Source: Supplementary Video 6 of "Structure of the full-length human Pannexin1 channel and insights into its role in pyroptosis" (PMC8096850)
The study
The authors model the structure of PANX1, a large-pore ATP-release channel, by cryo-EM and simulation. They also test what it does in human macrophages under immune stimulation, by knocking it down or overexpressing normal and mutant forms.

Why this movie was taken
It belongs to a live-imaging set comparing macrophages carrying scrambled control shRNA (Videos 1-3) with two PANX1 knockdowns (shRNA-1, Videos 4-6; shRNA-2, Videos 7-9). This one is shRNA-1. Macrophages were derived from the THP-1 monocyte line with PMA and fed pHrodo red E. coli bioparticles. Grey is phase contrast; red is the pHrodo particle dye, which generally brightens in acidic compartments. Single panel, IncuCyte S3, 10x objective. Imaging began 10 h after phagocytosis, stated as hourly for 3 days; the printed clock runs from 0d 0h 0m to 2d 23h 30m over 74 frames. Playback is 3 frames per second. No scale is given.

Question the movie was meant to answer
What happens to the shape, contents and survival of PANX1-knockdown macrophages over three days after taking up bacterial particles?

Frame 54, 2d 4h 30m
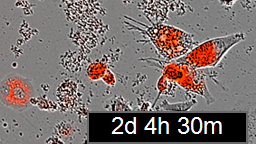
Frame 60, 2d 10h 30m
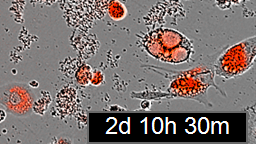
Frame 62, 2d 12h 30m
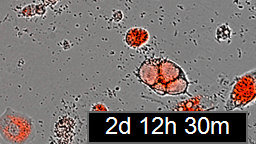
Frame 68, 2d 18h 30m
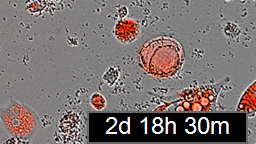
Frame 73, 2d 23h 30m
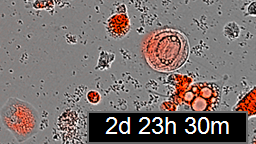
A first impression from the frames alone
Several vacuoles become one cell-filling vacuole without visible rupture, while pHrodo disperses rather than disappears. Seen: a few large rounded compartments (2d 8h30m-12h30m) give way to one nearly cell-filling compartment by 2d 16h30m. The cell outline stays continuous and pHrodo changes from bright seams to a weak diffuse signal. My earlier note recorded about one third more projected area with no fall in summed pHrodo. Inference: phagolysosomes fused and took in fluid faster than fission or ion-driven shrinkage could remove it, leaving a strained but unbroken cell. The order (many small, few large, one) points to fusion rather than one compartment simply swelling. The background does not mention vacuolation. The companion controls described in my notes collapsed before this age, so a specific PANX1 role is not shown.

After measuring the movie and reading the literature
Macrophage's vacuoles merge into one giant vacuole
In one of six vacuole-filled PANX1-knockdown human macrophages that had eaten bacterial particles, three large dye-filled vacuoles gave way to one that briefly filled the rounded-up cell, just after a disturbance seen in all six movies checked, so its cause and the cell's survival are unknown.

What cannot be tested comes first. These files hold phase contrast and one display-scaled red channel, hourly. They cannot show whether the vacuoles are lysosomes, whether membranes fused, whether the cell stayed intact, or whether PANX1 loss caused any of it.

What is seen, in one cell: a spiny macrophage with many small vacuoles comes to hold three large ones, then two main ones, then overlapping profiles, then a single pale-red disc nearly filling the cell at 2d16h30m. Bright red seams become diffuse. The outline grows between frames 60 and 66, by 46%, 15% or 7% depending on the mask. Summed displayed red does not fall, but early frames are more saturated, so this does not prove conservation.

Several results narrow the claim. The single disc is clear in one frame. Afterwards an inner ring sits inside the outline and shrinks by about half, with red also outside it. This may be residual cytoplasm around a giant vacuole, or a leaking vacuole in a ballooning cell. Between frames 61 and 62 all six movies opened jump and lose debris, probably handling or a medium change (inference). The step from three to one follows directly; the three large vacuoles were there before. Hand-fitted volume rises overall but not steadily, and assumes spheres.

It is also uncommon: 1 of 6 conspicuous vacuolated cells, and 0 of 3 other knockdown movies. Another cell here reached a few large vacuoles, then its place held a small dense round cell. Milder pHrodo-positive vacuolation appears in 4 of 4 knockdown movies and 0 of 2 controls, but the controls' main cells collapsed within 15 hours and never reach the relevant age.

The likeliest reading is swelling plus coalescence of phagolysosomal compartments as the cell rounds up, about 60%. The disturbance may have helped, and stacked vacuoles may exaggerate the merger.

The source captions already say knockdown cells become 'filled with growing vacuoles', and Supplementary Fig. S10 plots retained pHrodo and growing cells. The many-to-one end state is not mentioned in what I read. Elsewhere it is known: in floatptosis, Bergeyella-infected macrophages form fused LAMP1 vacuoles and single-vacuole cells, and blocking PIKfyve makes lysosomes fewer and larger. What remains new is a single, confounded example in a PANX1-knockdown cell fed particles. A fair test would mark lysosomes and dying cells in knockdown and control macrophages kept alive equally long, undisturbed on the final day.

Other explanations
(These can act together.) (a) Disturbance-assisted swelling (medium change or handling, itself inferred), about 40% as a contributor to the 3-to-1 step. For: synchronous event in 6 of 6 movies, immediate timing. Against: three large vacuoles existed before it; the vacuolated main cells in Videos 4, 5 and 7 went through it without collapse.
(b) Rounding, detachment and projection, so that stacked vacuoles look like one, about 30%. For: processes retract, the cell rounds and moves, frames 64-65 overlap, later nested rings. Against: frame 66 is a uniform disc with a rim of small vesicles.
(c) Terminal ballooning with a leaking vacuole or cell membrane, about 35% for frames 67-73. For: red zone outside a shrinking inner ring, spines gone, red spill at 73. Against: summed red does not fall, although dye reaching neutral cytosol should dim; the outline persists. The ring may instead be residual cytoplasm seen face-on.
(d) Pure swelling of one compartment, under 10%: three comparable ones at 60-62.
(e) Lost identity at the jump, under 5%: the same three-lobed cell is recognisable either side.

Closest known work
NEAREST: PMC12537989 (opened), 'floatptosis': macrophages infected with a Bergeyella variant form LAMP1/Rab7 vacuoles that enlarge, fall in number by fusion and give 'single vacuole-occupied' cells, with PI entry late. Same: many-few-one order in a macrophage, after bacterial exposure. Differs: live infection or bacterial proteins, mouse cells, about 20 h, markers shown, no PANX1 knockdown. Left as new: one PANX1-knockdown THP-1 cell fed bioparticles showing a similar shape sequence.
PMC8610251 (opened): PIKfyve inhibition makes macrophage lysosomes fewer and larger; drug-induced, not described as cell-filling in the passages read.
PMC11171791 (opened): PIKfyve-mutant zebrafish macrophages hold giant LAMP1-positive fused lysosomes; a different cause.
PMC9203271, PMC9630563 (abstracts only): ion channels shrink macropinosomes; possible mechanism, not a PANX1 test.
PMC8261248, PMC3118192 (abstracts only): methuosis, vacuolation ending in cell death.

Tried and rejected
The first red-threshold tracker jumped to a neighbour. Polar edge tracing is usable for frame 60 and 66 but fell onto the inner ring or off the cell later. The texture mask took in spines and debris. All usable values are reported because they disagree on growth. Automatic largest-vacuole sizing in Video 5 jumped between objects and showed no clean trend (3-7 px radius), so is not used. Five other movies, the session limit, were opened; one control and two shRNA-2 movies remain unseen. Searches found no PANX1 lysosomal-vacuolation precedent, within openly licensed titles and abstracts only.

